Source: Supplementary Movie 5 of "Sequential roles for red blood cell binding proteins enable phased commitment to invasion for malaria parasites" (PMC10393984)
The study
The authors film merozoites of the malaria parasite Plasmodium knowlesi, the motile stage released when an infected RBC bursts (egress), as they meet RBCs in culture. They use genome editing and antibodies to test what two families of RBC-binding parasite proteins do.

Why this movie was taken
It compares merozoites with and without one of these proteins, NBPXa. The parasites are a conditional knockout line in which rapamycin triggers removal of most of the NBPXa gene; removal is efficient but not total. Left panel, labelled DMSO: mock-treated control. Right panel, labelled Rapamycin: treated to delete NBPXa. Both show live parasites with human RBCs. The images are greyscale transmitted light, with no fluorescent marker visible. Imaging was at 37 °C, 1 frame per second; the printed clock runs from 0 to about 159 s. Its zero relative to egress is not stated. Each panel has a scale bar; its length is not stated for the movie (2.5 µm in the paper's stills).

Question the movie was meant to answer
How do merozoites in each panel behave on contact with RBCs, and what, if anything, happens to the RBCs they touch?

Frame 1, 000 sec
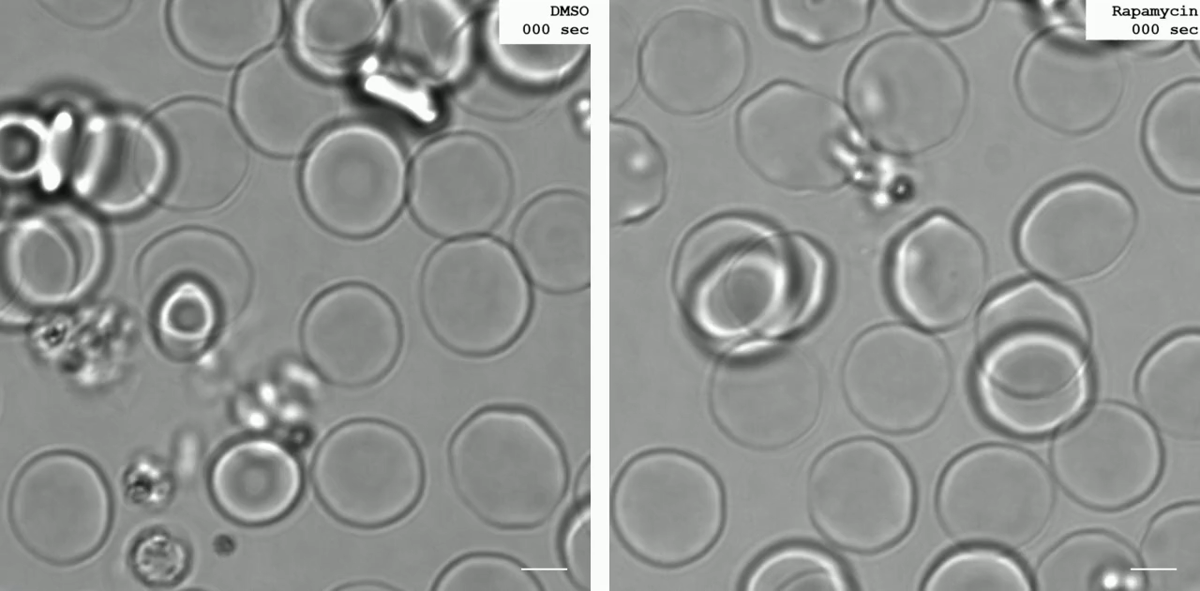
Merozoites, the malaria parasite's short-lived invasive cells, are being filmed among human red cells, which they must enter to replicate. Each merozoite has an actin-myosin motor and an apical end whose secretory organelles release adhesins and invasion proteins. Work on *P. knowlesi* shows merozoites gliding over red cells, deforming the membrane, pointing the apex inward, and then driving themselves through a tight junction; the host often turns spiky afterwards. The red cell has no motility of its own, so its pliable spectrin-backed membrane reports the forces applied to it. NBPXa belongs to the reticulocyte-binding-like family, and the comparison asks which step fails without it. Because excision is incomplete, an occasional treated parasite may still carry the protein.

Both panels appear to be at or just after egress, with parasites not yet dispersed. In the control, small refractile bodies, probably merozoites, lie loosely clustered beside a thick-rimmed red cell; in the treated panel, a similar group sits against two red cells, with a dark body that may be residual haemozoin. Most red cells keep smooth outlines, and the angular or overlapping ones cannot be attributed to parasites. No invasion is evident yet, so this is the baseline for both populations.

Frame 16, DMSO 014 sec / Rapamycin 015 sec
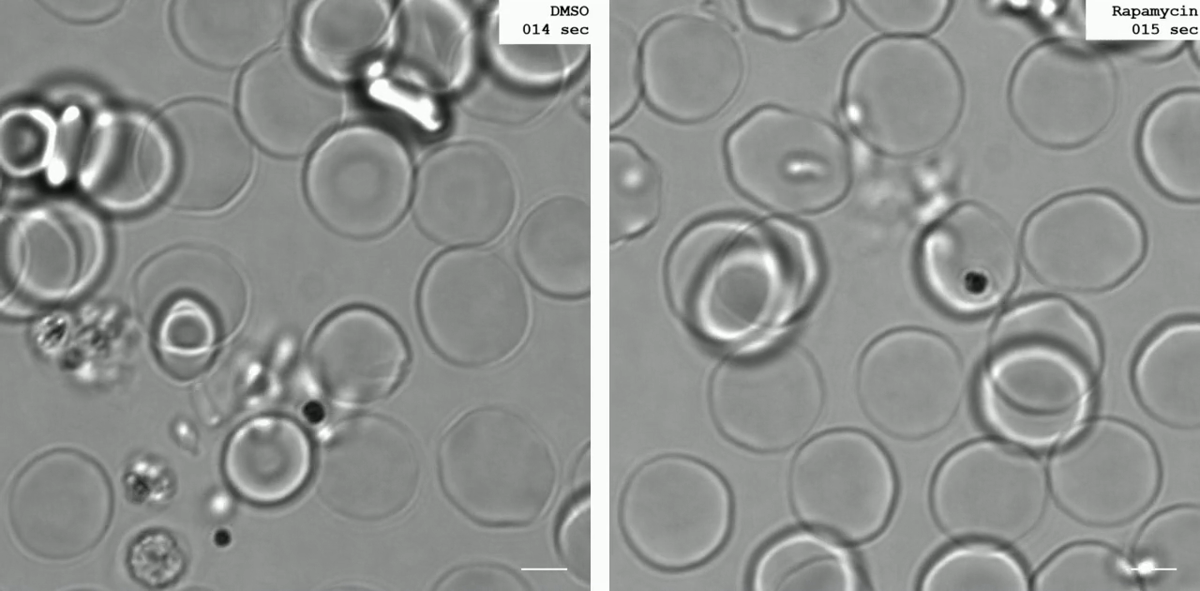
Merozoites are dispersing in both panels, and within about 15 s host contact already looks different. In the rapamycin panel, the parasites separate within the first few seconds into single elongated bodies that travel over nearby red cells. Motility and initial contact therefore probably do not need NBPXa, assuming these parasites lack it. The dark, now compact haemozoin body moves over the neighbouring red cell, just behind a faint elongated shape. A gliding merozoite is probably towing it, since the surrounding cells shift little, though drift could contribute. That red cell tilts or changes its outline, but it was angular to begin with and shows no clear local indentation.

Control merozoites stay more clustered, with a few at the edges. One of these slides from the cluster onto the flat red cell beside it at about 11–12 s and lies across the disc. By 13 s a sharp crease crosses that disc around the parasite, and by 14 s the crease has moved to the far rim, following the merozoite's path. This probably reflects parasite-driven membrane deformation, after strong adhesion couples the motor to the host surface. No merozoite has visibly entered a red cell yet.

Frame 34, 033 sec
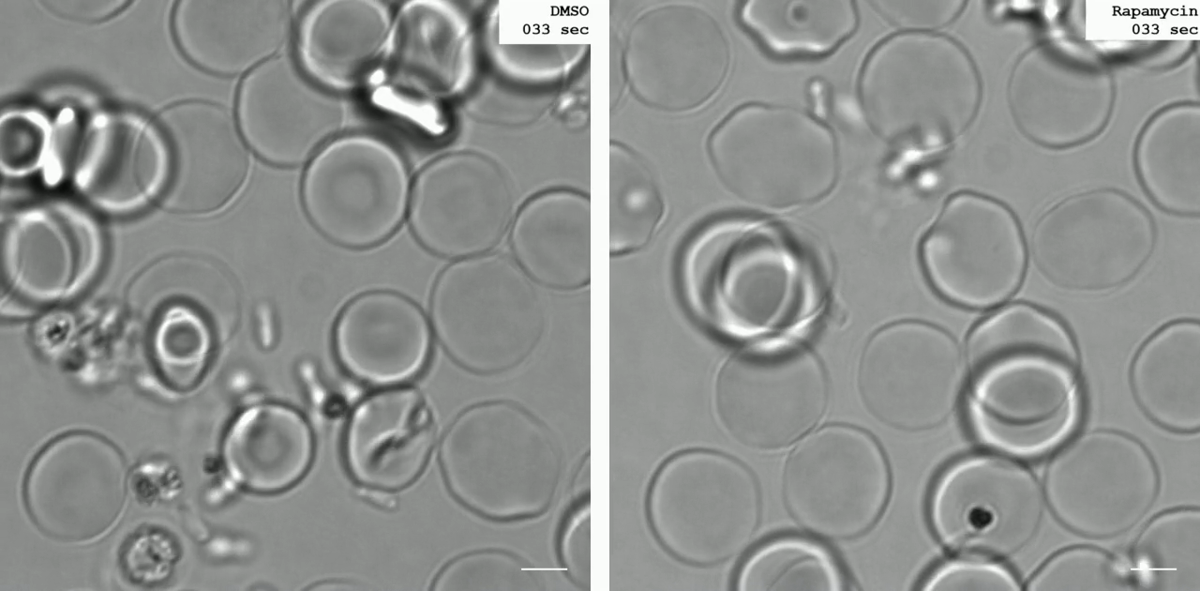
Control merozoites are now bending host membrane hard, while rapamycin-treated ones glide over red cells without comparable distortion. In the control, the red cell creased earlier rounds up again as its merozoite slips off the far rim by about 17 s, so that encounter was transient. Its flat neighbour is engaged next: its rim thickens by 23 s, bright bodies lie on it at 27 s, and deep folds cross it by 30–33 s, with one elongated merozoite lying along the fold and another at the edge. Folding this fast probably means that merozoites grip the membrane strongly enough for their actin-myosin motors to wrap it around them. Entry is not resolved.

In the rapamycin panel, an elongated merozoite leads the haemozoin across the overlapping red cells onto the next, about two cell diameters in 18 s (roughly 1 µm/s, close to the 1.1 µm/s reported for gliding *P. knowlesi* merozoites [PMC13212327]). This strengthens the towing interpretation over drift. The crossed cells keep their outlines, suggesting that gliding traction remains but the stronger coupling needed for deformation is missing, plausibly NBPXa-dependent.

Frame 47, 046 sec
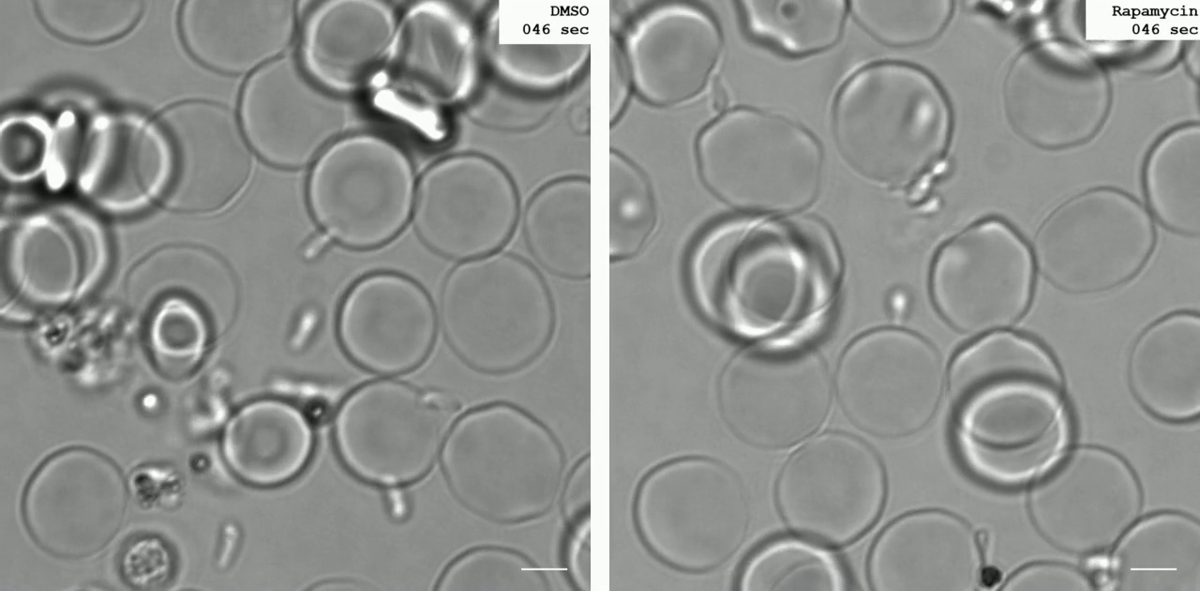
Control merozoites are sampling hosts in succession, deforming each one strongly and then letting go. The folded red cell is smooth again by 35 s, too soon for the folds to be a lasting commitment. Its upper neighbour then creases at 37 s, is deeply folded at 40 s and rounds up by 43 s, just as a merozoite emerges on its far side and attaches to the next red cell. This is probably the same parasite, gripping and releasing the membrane as it glides, while the elastic spectrin skeleton restores the disc.

In the rapamycin panel, one merozoite leaves the stacked red cells, slides along the next cell's rim with only a slight local dent at 41 s, and stands on one end by 44–46 s. Motility and end-on attachment therefore persist, but without whole-cell folding. A slender body now beside the haemozoin again supports towing. Two other touched cells develop thicker rims, which could be weak deformation or tilting. No entry is visible in either panel.

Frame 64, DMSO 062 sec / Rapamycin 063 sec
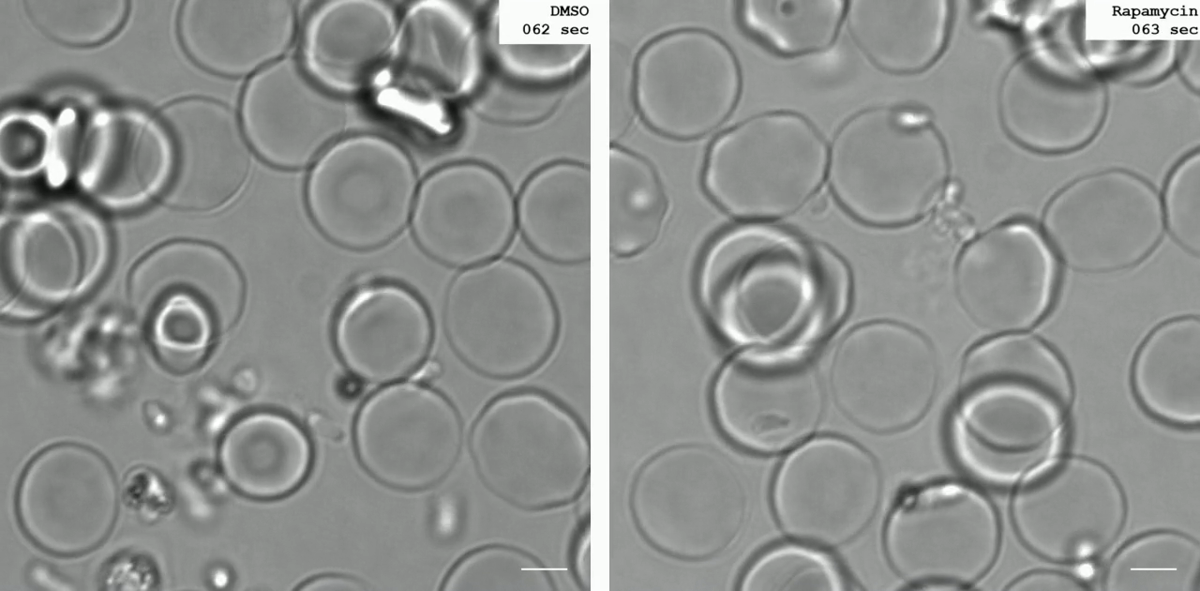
Merozoites in both panels keep gliding from host to host, and neither panel shows an entry. In the rapamycin panel, the upright merozoite topples off its rim by 49 s, crosses the gap to the stacked cells, and slides onto the flat red cell below by 59 s. From 52 to 63 s it averages about 1 µm/s, so end-on contact did not commit it to invasion. That red cell's rim thickens, probably because gliding traction slightly lifts or tilts it, but the disc never folds. A bright merozoite towing the haemozoin also works round a neighbouring cell, whose rim thickens and flattens locally. Treated parasites can therefore grip and weakly load the membrane.

Control hosts bend again, but only for a second or two each. The flat lower red cell creases along its upper edge at 49–51 s as a merozoite works along it, and is smooth by 53 s. Another merozoite reaches the middle red cell at 52 s; the disc cups and creases around it at 54 s and relaxes by 55 s, leaving a thickened rim that persists to 62 s. Strong folding thus seems episodic, perhaps needing particular adhesion and alignment.

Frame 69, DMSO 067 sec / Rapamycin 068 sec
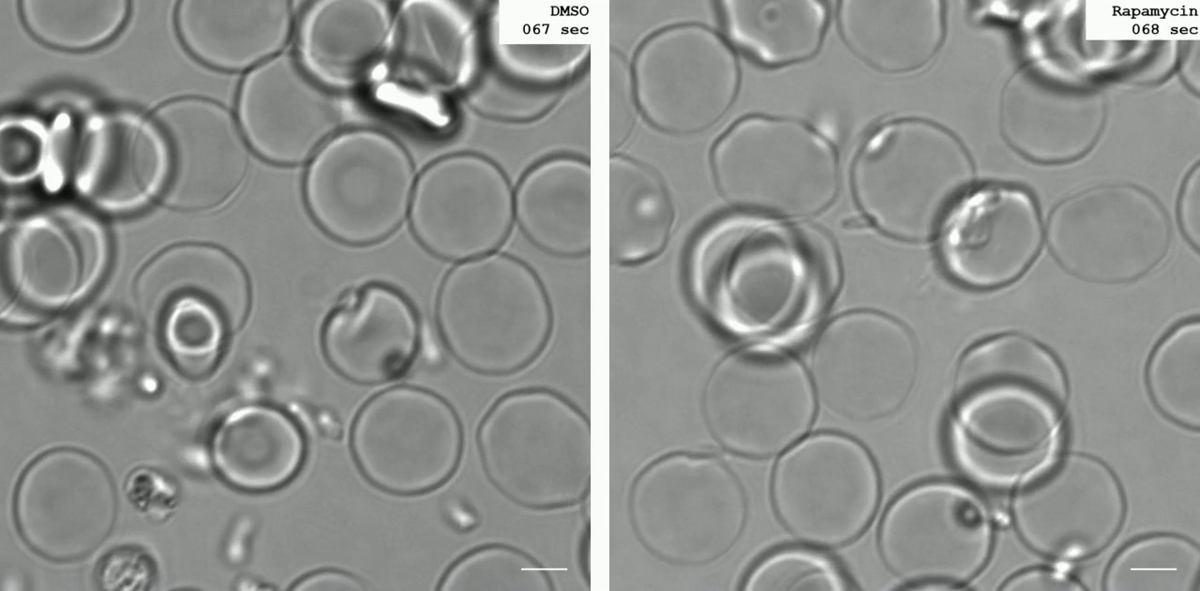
Host loading resumes in the control. One merozoite, elongated at the middle red cell's upper edge at 63–65 s, looks compact and bright on the rim at 66 s, perhaps because it has tipped end-on. By 67 s the membrane there is notched and creased across the disc. The onset within about a second suggests that adhesion suddenly coupled the parasite's motor to the pliable host surface. A dark body, possibly haemozoin, also travels round the lower rim behind a second merozoite, so that parasite may contribute.

In the rapamycin panel, merozoites still move freely: one slides off the flat red cell onto its neighbour's rim, leaving the first smooth, while another body leads the haemozoin across its host. One red cell, however, develops a thick rim and narrows from 66 s as an irregular cluster moves onto it. This may be deformation or tilting, by merozoites or attached membrane debris, so host response is not wholly absent here; incomplete excision is another possibility. No entry is resolved.

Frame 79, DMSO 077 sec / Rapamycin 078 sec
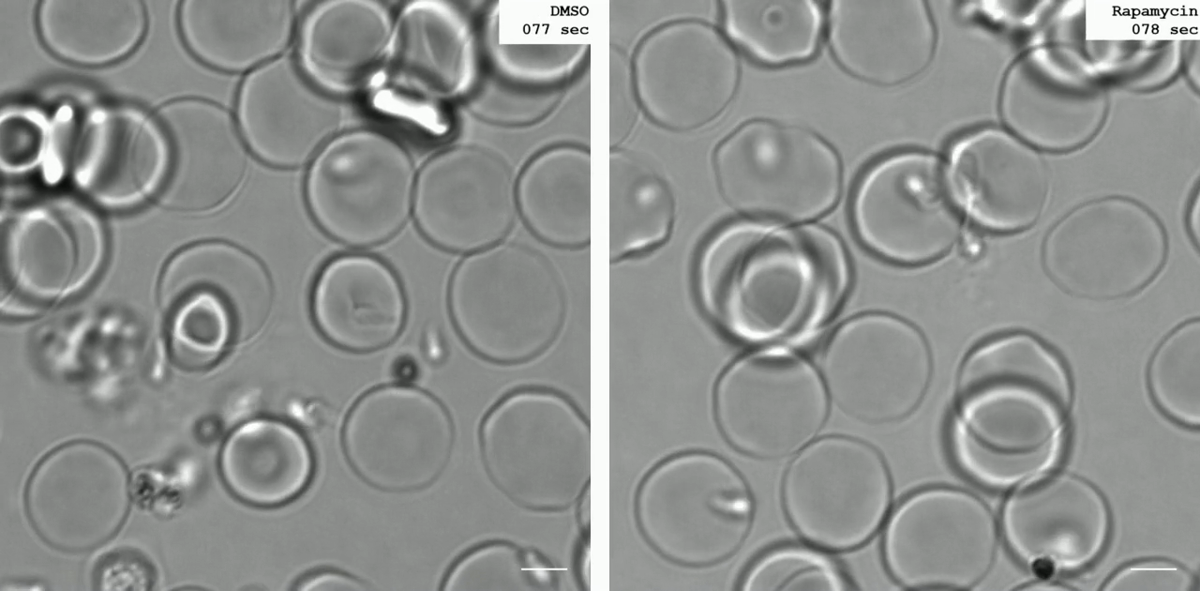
A control merozoite folds its host almost in two, then the red cell recovers within seconds. The notch seen earlier deepens at 69–70 s into a sharp fold that pulls the whole middle cell angular. By 73 s the fold is relaxing, and by 75 s the cell is rounding up as the spectrin skeleton recoils. The dark body drops away toward the cell below while the groove persists, so its carrier was probably not the main source of force. A faint slender outline, probably the merozoite, remains within the disc at 77 s. This could be early entry, but a parasite lying over or under the cell would look similar.

Treated merozoites also glide across discs, and one crosses the lower-left red cell without bending it. The narrowed cell reopens as the irregular cluster shifts to its edge, making that response reversible. Its neighbour, with merozoites lying across it, gains a thicker rim but does not fold. This fits weakened coupling without NBPXa, rather than lost motility.

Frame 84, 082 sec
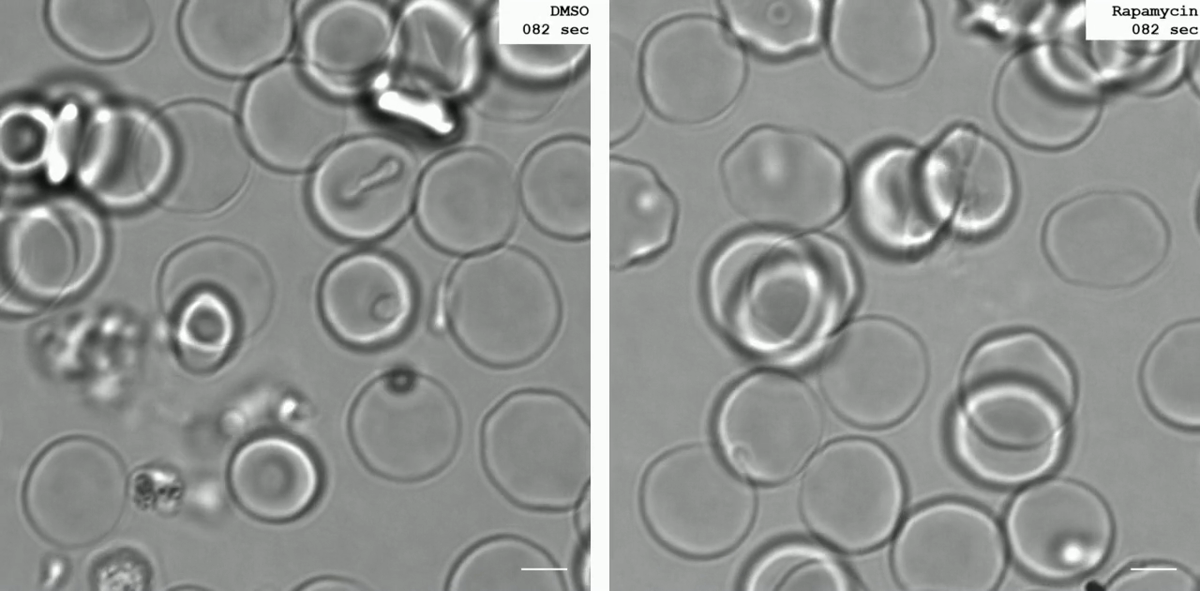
A control merozoite refolds the middle red cell, and this is now the best candidate for entry. The disc goes angular at 78 s, is narrow and deeply creased at 79–80 s, and rounds up by 81–82 s. The slender outline within it has become a small rounded one at 82 s, which would fit a merozoite rounding up inside a vacuole, although one on the surface could look similar. On the cell above, a second merozoite turns from a bright spot into a club-shaped outline while its host stays smooth, so gliding and entry cannot be separated there.

Treated parasites can also be associated with strong distortion: the thick-rimmed cell cups progressively from 79 s, and by 82 s its neighbour has narrowed and creased. That weakens my earlier view that folding is missing without NBPXa. An unexcised parasite, residual coupling, or the two cells being drawn together or tilted could explain it. Another treated merozoite crosses from the lower-left red cell to its neighbour, leaving both smooth.

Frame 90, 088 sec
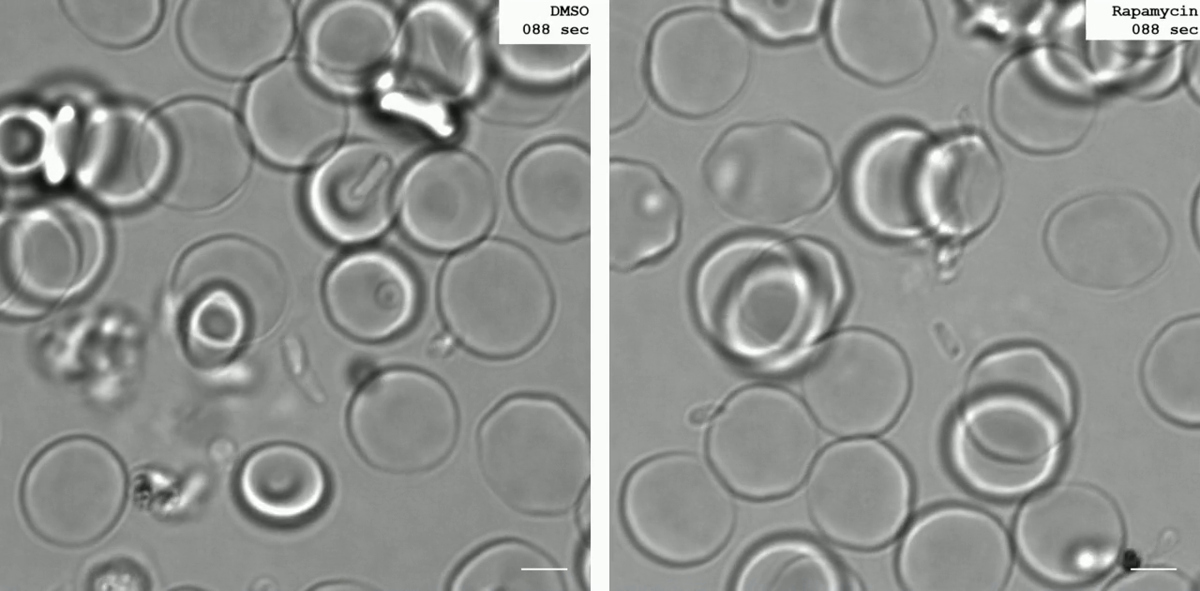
The control's entry candidate grows more convincing: the small rounded outline stays put in the middle red cell through 88 s while its host remains round, as expected of an internalised merozoite. A parasite resting on the surface is not excluded, and the host shows no spiky outline yet. In the cell above, the elongated merozoite keeps moving and turning within the disc outline as its host cups and narrows, most clearly by 87–88 s. It probably pulls the membrane around itself.

In the rapamycin panel, a merozoite emerges from the distorted pair at about 84 s and glides across open space at roughly 1 µm/s, so its motor works without red cell contact. Another slender body projects from the pair's upper edge. The right-hand cell's crease relaxes by 87–88 s, although parasites or debris remain below and its partner stays cupped. This distortion was therefore at least partly reversible, with no visible entry. Elsewhere, a treated merozoite works up its host's rim and projects outward, leaving the disc smooth.

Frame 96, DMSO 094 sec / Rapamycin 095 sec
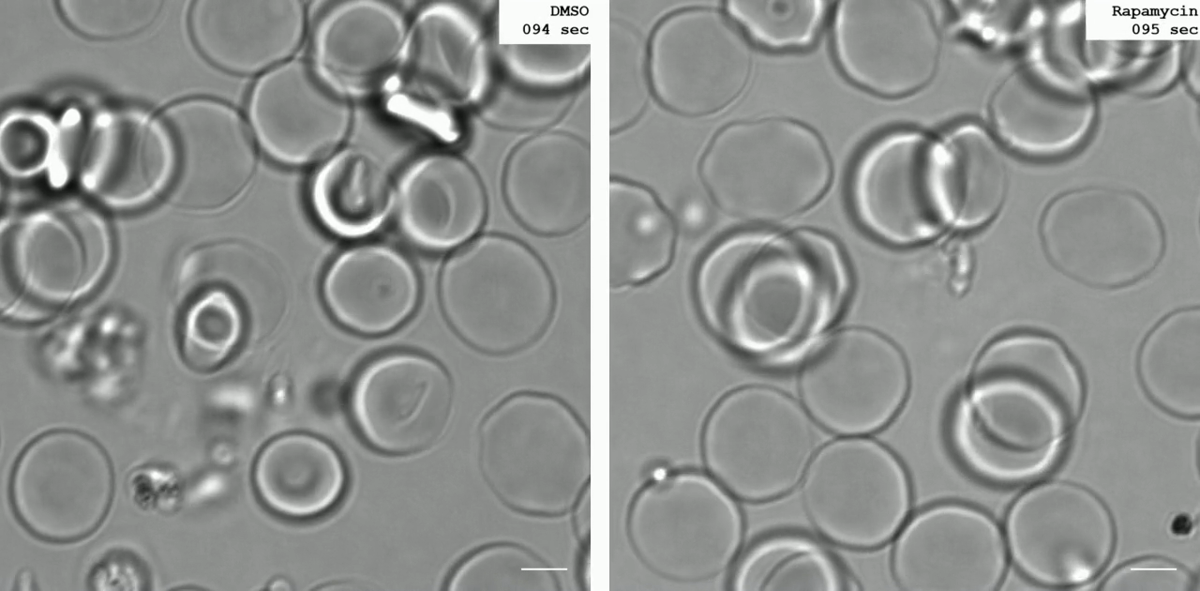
Control merozoites keep bending new hosts soon after contact. One leaves its red cell's edge at 88 s, crosses to the cell below by 90–91 s and lies over its disc at 92 s; that host thickens and cups by 94 s, probably as adhesion transmits the motor's pull. The elongated merozoite higher up swings round while its host narrows sharply at 92 s, then partly reopens, still cupped; this fits membrane wrapping without proving entry. The entry candidate holds its place in the round middle cell, though its outline shrinks and fades to a faint dot, through rounding or a focus change.

In the rapamycin panel, a merozoite leaves its host's rim, glides to the next cell and becomes a compact bright spot on its edge by 93 s, probably standing end-on, without bending it. A slender body from the distorted pair reaches the neighbouring disc, whose rim thickens by 95 s, from weak loading or tilting. The haemozoin trails another merozoite into open space, supporting towing. No entry is evident there.

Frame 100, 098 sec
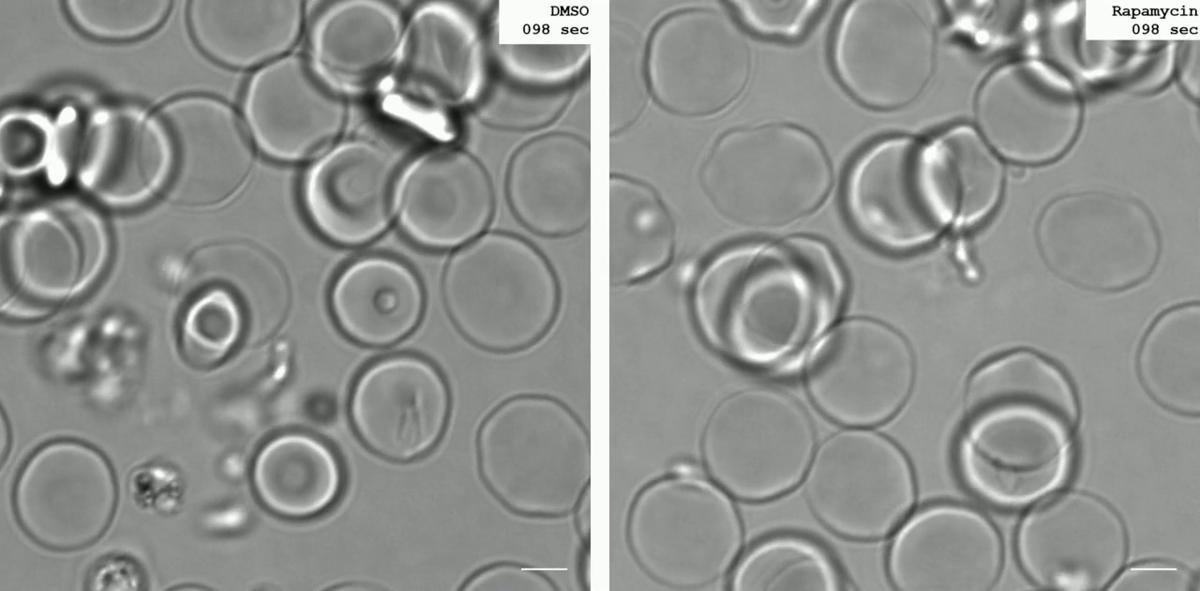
A control host is recovering from wrapping as its merozoite reaches the rim. The narrow, cupped upper red cell opens from about 97 s into a broader disc with only a central dimple, just as the slender parasite outline flattens against its upper edge and fades from view. The wrapping itself therefore probably ended in release rather than entry, though the merozoite was last seen still touching that rim. In the lower host, the cupping eases, but an elongated outline swings upright across the disc, flanked by fine creases, so the parasite still loads the membrane locally. The entry candidate sharpens again into a small round body at the same place, making its earlier fading probably a focus change; internalisation remains likely but unproven.

In the rapamycin panel, a slender body stays tethered by one end below the distorted pair and pivots, while a bright merozoite glides round the left cell's rim without folding it. The end-on merozoite also slides along its rim, uncommitted. A stacked cell becomes peaked as a small outline appears on its partner, perhaps through weak traction or tilting.

